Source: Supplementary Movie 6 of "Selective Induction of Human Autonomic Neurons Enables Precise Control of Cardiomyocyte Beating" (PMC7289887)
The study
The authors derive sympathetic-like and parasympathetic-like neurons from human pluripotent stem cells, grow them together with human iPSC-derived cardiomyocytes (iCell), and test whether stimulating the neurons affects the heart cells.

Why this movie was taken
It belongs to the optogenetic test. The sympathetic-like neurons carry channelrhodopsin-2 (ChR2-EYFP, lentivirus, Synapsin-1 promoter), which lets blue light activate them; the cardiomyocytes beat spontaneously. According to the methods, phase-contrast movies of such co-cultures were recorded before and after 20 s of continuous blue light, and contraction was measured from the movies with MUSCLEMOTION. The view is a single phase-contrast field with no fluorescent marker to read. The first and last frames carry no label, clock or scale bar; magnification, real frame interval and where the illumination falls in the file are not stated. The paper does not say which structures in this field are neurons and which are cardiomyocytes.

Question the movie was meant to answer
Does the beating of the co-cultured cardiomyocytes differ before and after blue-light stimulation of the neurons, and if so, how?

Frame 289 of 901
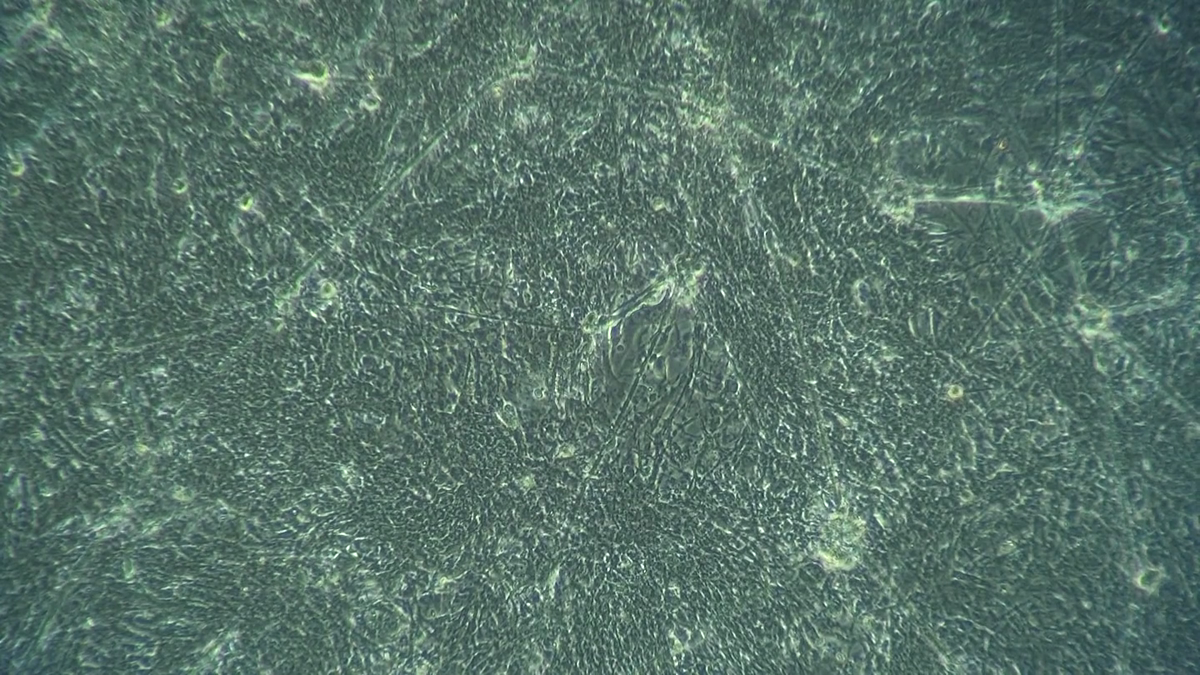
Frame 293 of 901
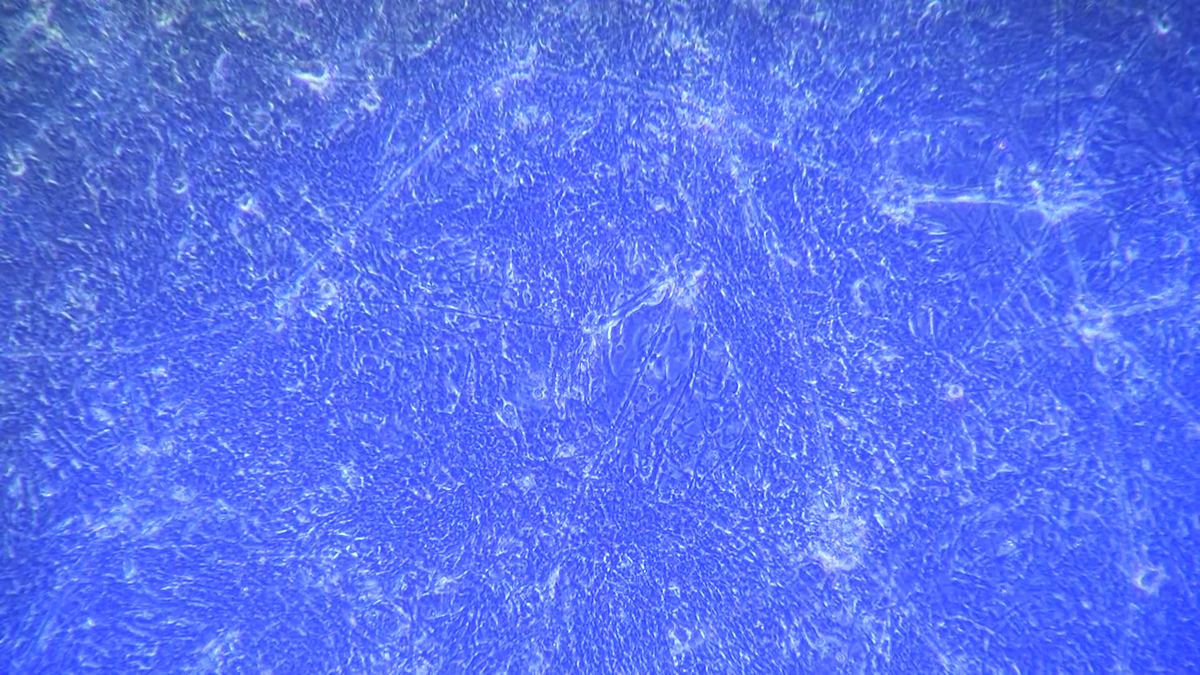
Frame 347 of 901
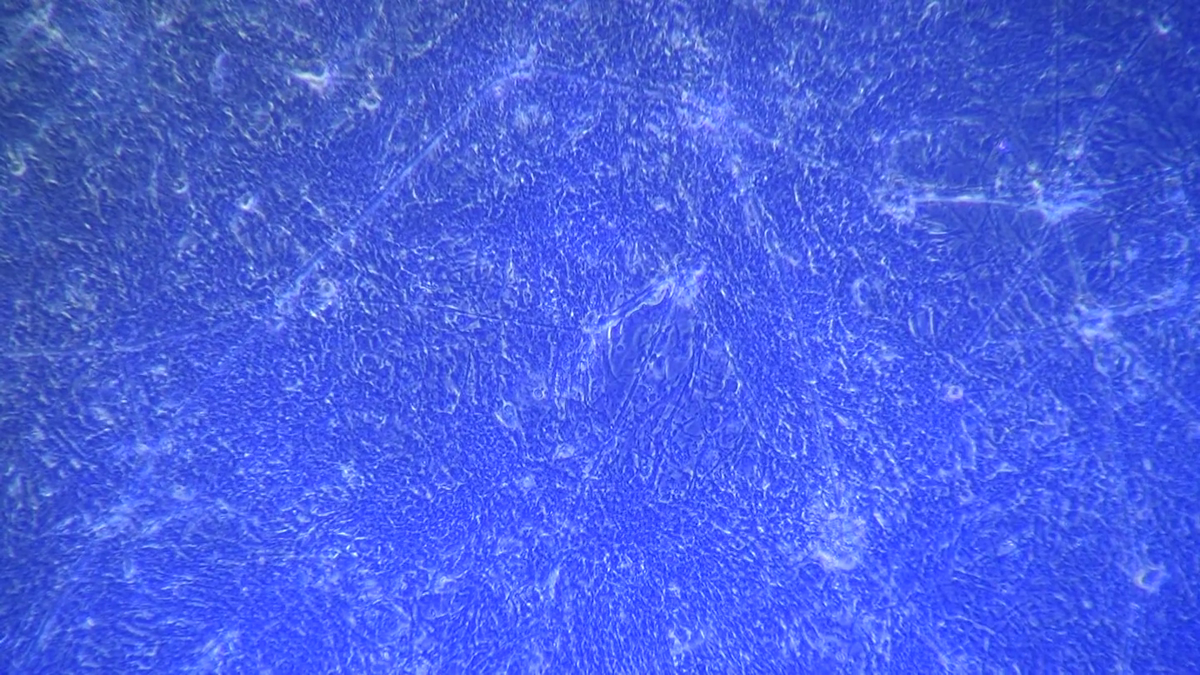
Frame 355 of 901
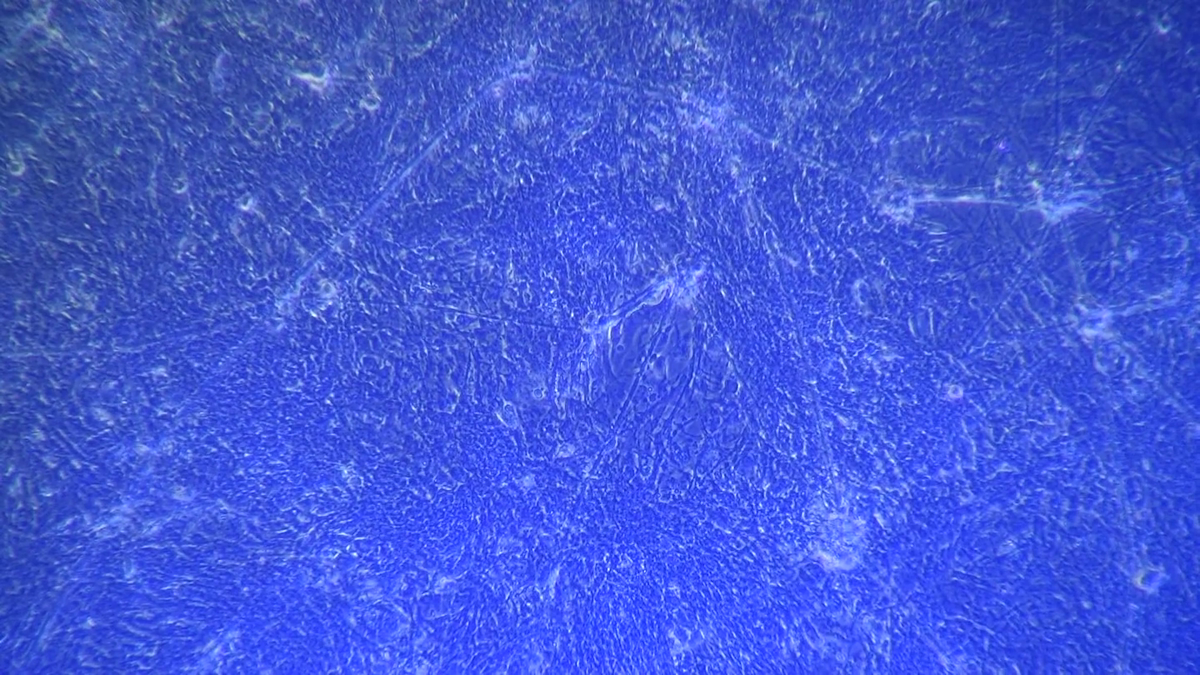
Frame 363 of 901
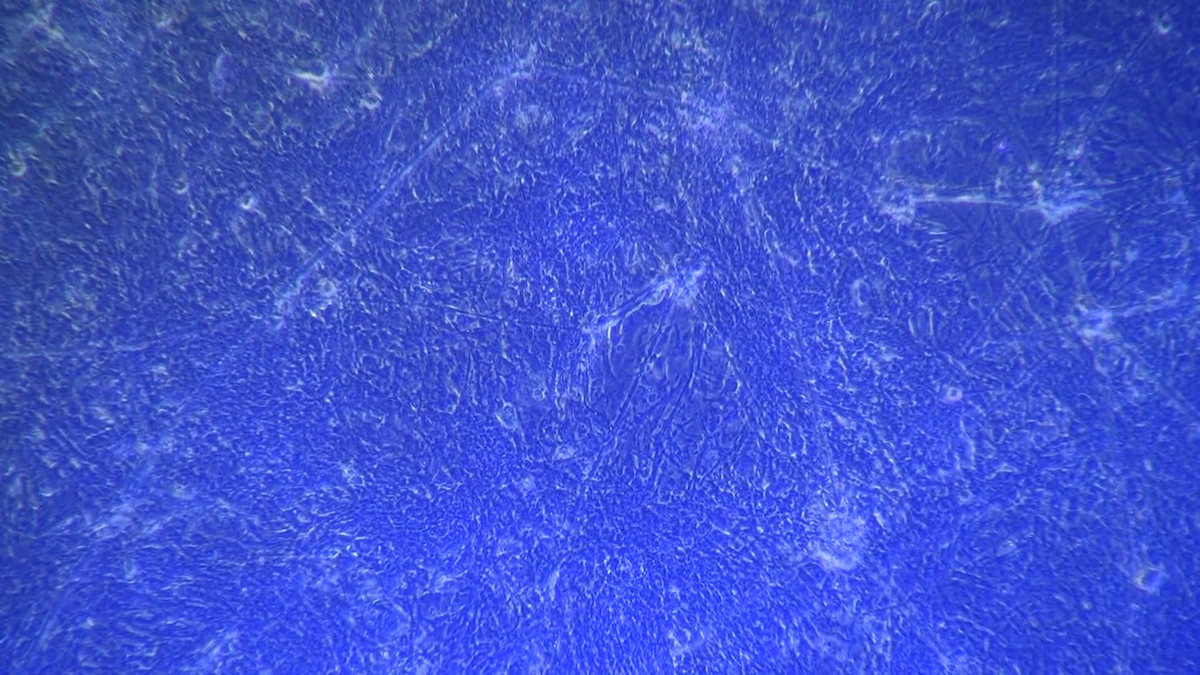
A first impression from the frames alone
The first light-driven beat comes earlier than a simple switch to the new rate allows. Seen: the last baseline beat starts near frame 280, light arrives at 292, and the next beat starts near 298. That 18-frame interval is shorter than the later intervals of about 21 to 22, although the light covered only its last third. Calculation: at 292 the pacemaker had completed about 12/34 of its cycle, so a step to a 21-frame rhythm would place the beat near frame 306, about 8 frames later than observed. Inference: onset adds a transient kick or phase reset on top of the steady speeding. Channelrhodopsin's early peak current, a burst of fast transmitter, or current passed directly into coupled muscle would fit. Slow cAMP build-up or gradual warming predicts the opposite, a first interval longer than the later ones. One trial, with timing good to about 2 frames.

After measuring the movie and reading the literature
Heart sheet beats early after blue light
In the one light onset filmed, the heart-cell sheet gave its next beat after the shortest interval in the film, so the light acted within part of one beat, but only about 2 to 3 of the claimed 8 frames of extra earliness survive a realistic account of the heart-cell cycle.

What cannot be tested comes first: there is one light onset in one culture, and no other movie of the paper shows heart cells under light. Mechanism is therefore inference.

The film shows a coupled sheet of human heart cells, grown with light-sensitive sympathetic-like neurons, before, during and after blue light. I tracked sheet displacement and timed every contraction.

The observation is right. In the dark the sheet beats every 33.8 +/- 0.7 frames (8 intervals). The last dark beat is at frame 280.1, light arrives at about 292, and the next beat is at 298.4. That 18.35-frame interval is shorter than 12 of 12 later lit intervals (20.45-25.15), in 464 of 464 trackable regions of the same sheet. Contraction width is steady and camera lags at light-on and light-off match within about half a frame over most of their course, so missing frames are unlikely.

The inference needs trimming. The claimed 8-frame excess assumes a uniform pace through the cycle. Heart cells are refractory early: in iCell spheroids early pulses have little effect or delay the beat, and shortening starts at phase 0.38-0.71. If only the excitable part is speeded, a step predicts about 21.2 frames, an excess of about 3. The uniform rule also fails at light-off (27-29 predicted, 44.6 observed). The excess is p = 0.015 against the next five intervals but only 0.03-0.06 against their lengthening trend, under which the first interval should be shortest anyway. A threshold-shift model with slow adaptation and no kick predicts 18.4 without having seen that interval, yet misses the second interval and the light-off pause. No model tried fits everything. A separate kick is allowed, not required.

What survives: the light acts within about 6 frames, so slow cAMP build-up or warming alone does not explain this onset. The authors' nicotine responses climb over some 20 s in 3 of 3 sympathetic co-cultures. The lengthening during light and the 44.6-frame pause afterwards fit a depolarising drive with adaptation or overdrive suppression (inference). Whether current enters from coupled cells, from opsin in muscle, or by very fast neuronal transmission cannot be told.

The paper reports faster beating and block by propranolol, but no beat-by-beat light response. The nearest known work is the optogenetic phase-response study in iCell spheroids; sustained opsin current in coupled fibroblasts also speeds heart cells, and opsin-bearing sympathetic neurons evoke heart-cell action potentials. This is one further example of a known kind.

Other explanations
1. A separate transient kick or phase reset on top of steady speeding, the first reader's view (about 30%). For: 18.35, then 21.8 and 20.5, like an evoked beat followed by resetting. Against: the 8-frame excess assumes uniform phase. With the first 12 frames of the cycle fixed, a plain step predicts 21.2, leaving 2.9 frames, not 7.3. The uniform rule also fails at light-off (27-29 predicted, 44.6 observed).
2. Slow build-up only (cAMP over seconds, warming): under 5% as sole cause; it predicts intervals that shorten gradually, the reverse of what is seen. The authors' sympathetic co-cultures speed up over some 20 s after nicotine (3 of 3 samples, Supp. Fig. 4b). A later adrenergic part is not excluded.
3. Chance early beat: about 10% for the 2-3 frame excess (p 0.015-0.06, n = 1); negligible for the shortening below baseline (largest baseline deviation 1.5 frames, against 15.5).
4. Missing frames at light-on: about 3%. Resting-phase frames could be lost invisibly, but the matched camera lags argue against a 3-frame loss.
5. Frame-rate change with exposure: about 2%; contraction width is constant and exposure did not change until about frame 327.
6. Opsin in muscle rather than in neurons: a sub-case of the best explanation, not separable here. The paper's propranolol block argues for an adrenergic step in its before/after measure, and its cardiomyocyte-only control argues against a direct light effect on unmodified muscle; neither is shown during light.

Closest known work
Nearest: PMC12900431 (opened): optogenetic phase-response curves in six iCell-type heart-cell spheroids coupled to channelrhodopsin HEK cells; early pulses have little effect or delay the beat, later pulses shorten the cycle, discontinuity at phase 0.38-0.71. Same: light current through coupled cells, phase-dependent shortening. Differs: 10-ms pulses, spheroids, HEK cells. Left as new: only the single example of a long light step in a neuron-heart sheet, with a shortest first interval and a pause at the end.
PMC7904933 (opened): continuous blue light on channelrhodopsin myofibroblasts coupled to rat heart cells speeds beating and stops on light-off; no first-beat timing in the passages read.
PMC7363704 (opened): 3-s blue light on channelrhodopsin sympathetic neurons evokes action potentials in co-cultured rat heart cells; no first-interval analysis in the passages read.
PMC10730631 (opened): continuous red light raises beat frequency in opsin-expressing human heart tissue at low intensity.
PMC8902305 (opened): review citing rapid heart-rate effect of sympathetic photostimulation in vivo (Prando 2018, original not opened).
PMC13538559 (opened): opto-sympathetic organoids fused to human heart muscle; only beating-rate change in the passages read.
PMC13464303 (keyword search, no match).

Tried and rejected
Uniform-phase rate step: reproduces the first reader's prediction (frame 305.7) but fails at light-off, so rejected as a yardstick. Uniform phase with adaptation: overpredicts the first interval (22-25 frames). Refractory-plus-diastole with adaptation: 21.1-21.6, leaving about 3 frames. Threshold shift with adaptation: fits the first interval, misses the second and the light-off interval. New leading site: not seen. Exposure, frame-rate or missing-frame artefact: argued against by contraction width and matched camera lags. Ten searches were not exhausted; eight were run (23-25 list them with one more), in openly licensed titles and abstracts only.

